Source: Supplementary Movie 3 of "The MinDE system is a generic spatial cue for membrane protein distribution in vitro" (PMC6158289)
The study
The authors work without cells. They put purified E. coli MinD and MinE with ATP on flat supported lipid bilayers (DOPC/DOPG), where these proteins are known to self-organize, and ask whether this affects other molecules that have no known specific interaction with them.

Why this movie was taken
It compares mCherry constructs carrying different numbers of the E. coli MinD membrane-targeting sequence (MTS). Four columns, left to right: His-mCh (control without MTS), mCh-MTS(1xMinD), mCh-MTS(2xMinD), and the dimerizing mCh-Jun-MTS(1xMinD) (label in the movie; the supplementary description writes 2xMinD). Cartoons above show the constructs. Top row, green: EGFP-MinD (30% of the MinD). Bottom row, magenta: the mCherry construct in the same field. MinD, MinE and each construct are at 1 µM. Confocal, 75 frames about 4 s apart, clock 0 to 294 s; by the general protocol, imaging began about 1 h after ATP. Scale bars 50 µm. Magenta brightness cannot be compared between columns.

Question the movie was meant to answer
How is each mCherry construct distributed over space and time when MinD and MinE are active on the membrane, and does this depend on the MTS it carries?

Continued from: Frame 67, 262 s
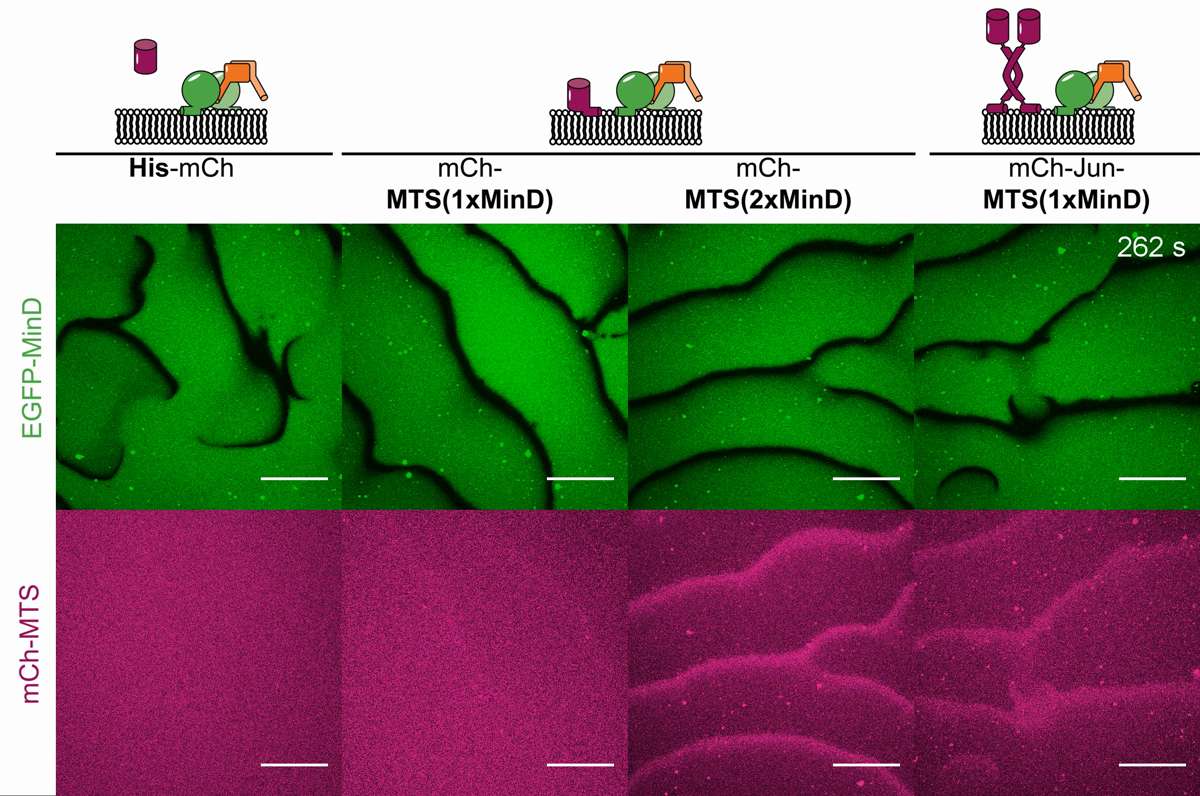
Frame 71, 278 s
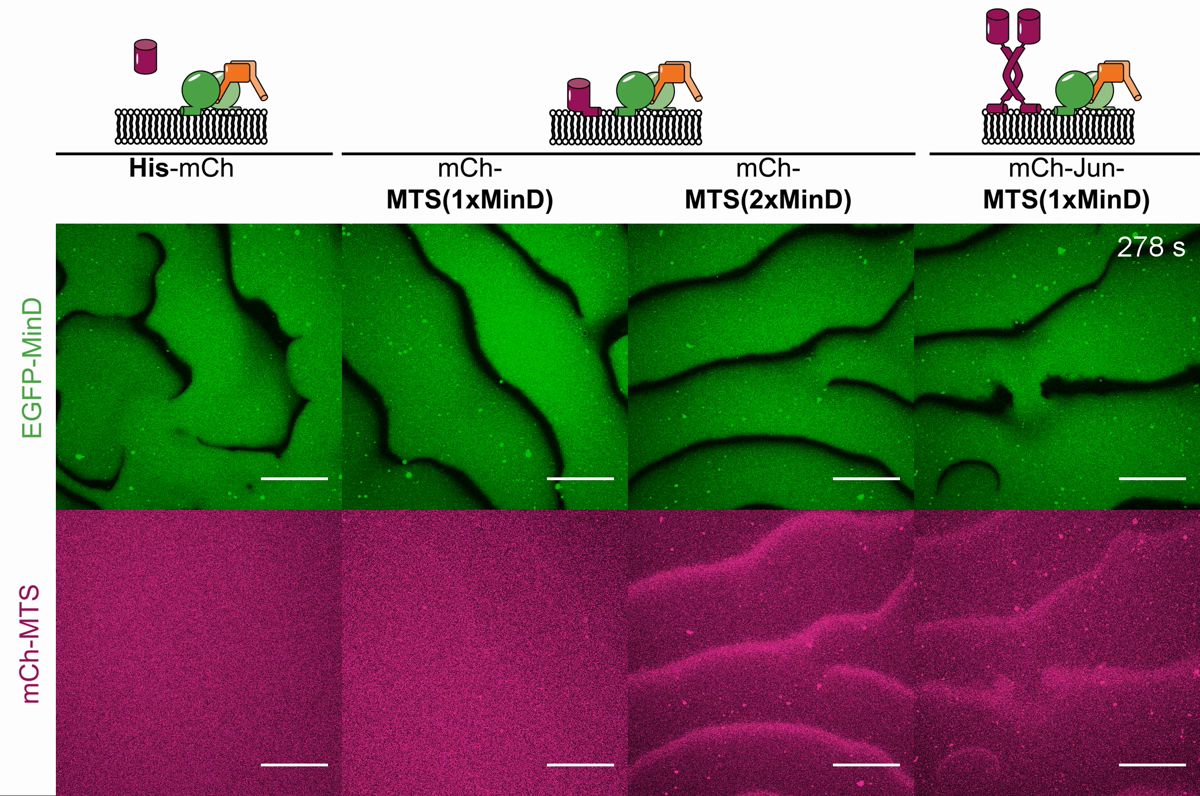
MinD rebinding has now cut the Jun field's lower front in two. A haze of MinD crosses the junction by 266 s, breaking the crescent-shaped rim, and by 270 s two blunt free ends face each other across a MinD-covered gap. This resembles the arrangement there from about 147 s until the fusion near 227 s, so the site appears to cycle between joining and parting, roughly as the two-helix hook does. The dimer fades in the gap but leaves a faint residue beside and below it, where MinD is still sparse. Release continues along the right-hand trough, which widens and turns ragged, and opens a new clearing at the lower edge.

In the two-helix field, the freed arm's tip stays put as the front above it moves away, and the bystander follows both.

In the His-mCh field, MinD refills behind the collided fronts, leaving one scalloped trough. In the 1xMTS field, rebinding largely closes the recent junction, giving the upper trough a free end. His-mCh shows no matching pattern; the single-helix construct again only faintly marks its troughs.

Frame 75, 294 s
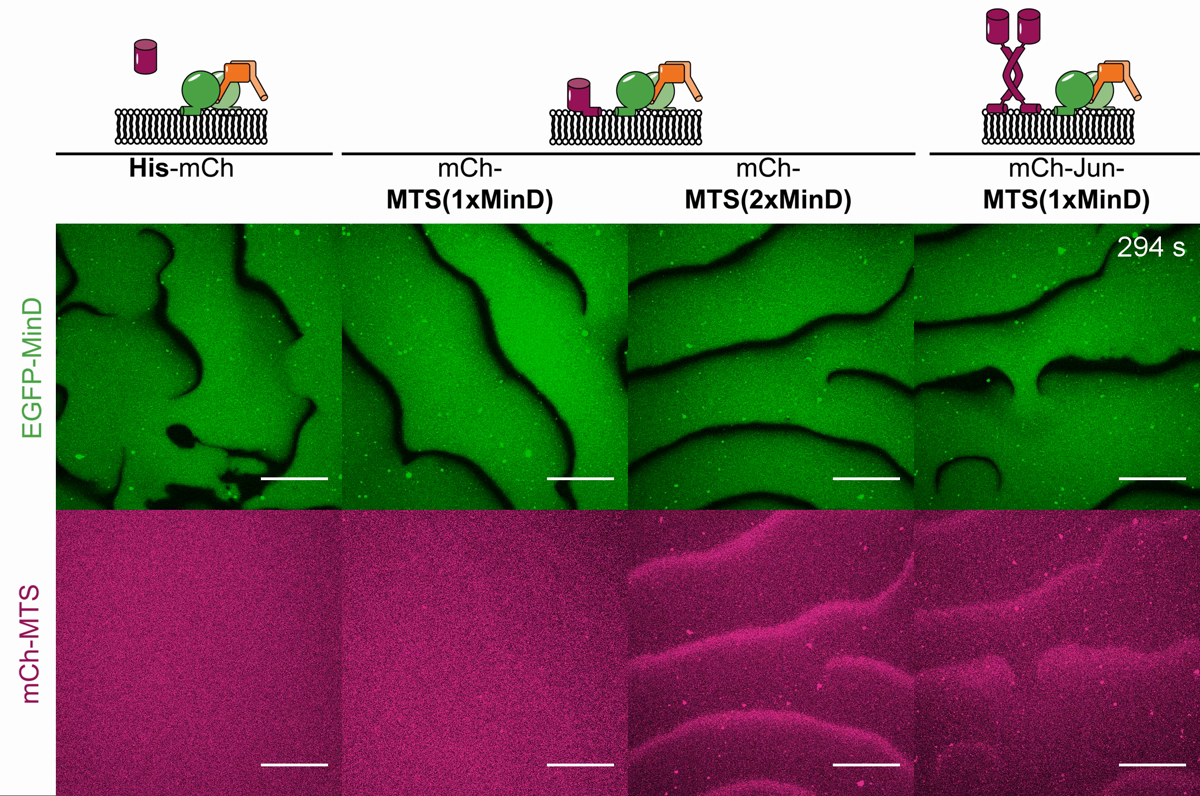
MinE-stimulated release is again opening spots that coalesce in the His-mCh field. MinD-free spots multiply along the lower edge from about 282 s and merge into a ragged clearing that joins the lower trough by 294 s, while a round clearing grows at that trough's trailing tip. Meanwhile MinD rebinding cuts the scalloped front, leaving two free ends. His-mCh marks neither change.

In the Jun field, the facing ends sharpen from blunt stubs into downward hooks as MinD fills in around them, and the dimer residue in the gap fades. This supports a recurring pair of spiral tips. A new front enters the bottom of the two-helix field, already carrying its bystander band. The single-helix construct still shows only its faint trough excess, about 3%.

Over nearly five minutes, then, constructs with two helices, whether linked or dimerized, are plainly excluded by MinD and follow its troughs. One MinD helix gives the same pattern barely above noise, and no helix gives none. Avidity, meaning slower unbinding, probably explains this: the MinD helix alone binds membrane weakly and needs two or more copies [PMC6803595]. Binding was not measured here, and blocked rebinding and lateral displacement remain unresolved.

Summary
MinD binds ATP, dimerizes, anchors in the bilayer and recruits more MinD and MinE. MinE then stimulates hydrolysis and MinD detaches. This cycle is known from other work; here MinE is unlabelled. EGFP-MinD formed dense bands separated by MinD-poor troughs that travelled throughout, at about 0.5-0.6 µm/s, passing a given point every 100-120 s. Waves turned around nearly stationary free ends, as spiral waves do. Fronts collided and annihilated (His-mCh field, 143-163 s). Scattered MinD-free spots coalesced into clearings (His-mCh field, 163-179 s), which MinD refilled as a haze. Fronts also joined and parted at recurring sites: the two-helix hook fused by 83 s, parted by about 107-111 s, lost its tip to MinD rebinding from about 175 s, fused again at 235-239 s and parted by 262 s. The two-helix and Jun-dimer constructs stayed enriched in the moving troughs, entering cleared membrane within seconds and fading as MinD returned. The single-helix construct did the same only very faintly, about 3% in every frame. His-mCh showed no pattern.

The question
The movie answers the distribution question clearly and the MTS dependence partly. The two-helix construct and the Jun dimer are anticorrelated with MinD in space and time, in every frame. The two-helix hook at 83 s and the dimer's branched band at 231 s are good examples. His-mCh stays uniform even over wide clearings (0, 147 s). The single-helix construct is weakly anticorrelated with MinD, hard to see by eye; unbound protein may hide part of its response. So one MinD helix gives a trace of patterning, and two paired or linked helices give it plainly. Helix number is not the rule in general: in another movie of this study, single helices from MreB, FtsA, FtsY and B. subtilis MinD visibly mark the troughs. Membrane affinity is the likelier variable; the E. coli MinD helix is known to be weak alone [PMC6803595]. Affinity was not measured here, contrast is not comparable between columns, Jun adds a coiled coil and doubles the mCherry, and one field per construct shows no replication. Blocked rebinding and lateral displacement remain unresolved.

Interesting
First, waves repeat, but some sites are slower. Whole fields look most like themselves after about 103 s (two-helix), 111 s (1xMTS and Jun) and 123 s (His-mCh). Joining and parting recur later: about 130 s at the Jun facing ends, about 150 s at the two-helix hook, and clearings low in the His-mCh field at 0, 147 and 294 s. Persistent spiral cores, or local bilayer differences such as the fixed specks beside the hook, could cause this. The wave periods are sure; the slower recurrences rest on one or two repeats. Longer movies, and imaging lipids before and after re-adding proteins, would test this.

Second, release often starts as spots ahead of a front, while refilling is hazy and gradual: at an average point MinD falls in about 12 s and needs about 40 s to recover to 90%. MinE may act cooperatively near a threshold. The contrast is clear; the mechanism is a guess. Labelled MinE and MinE titration would test it.

Third, bystander loss scales with MinD density: in the two-helix and Jun fields, mCherry falls steadily as MinD rises, and the dimer leaves a residue where returning MinD is sparse (131, 262-278 s). At equal MinD, however, both are denser during refilling than during release. They may respond with a lag of a few seconds, or unseen MinE may occupy membrane at the release edge; a small delay between channels could add to this. Calibrated densities, labelled MinE and single-molecule tracking could separate these, and unbinding from displacement.

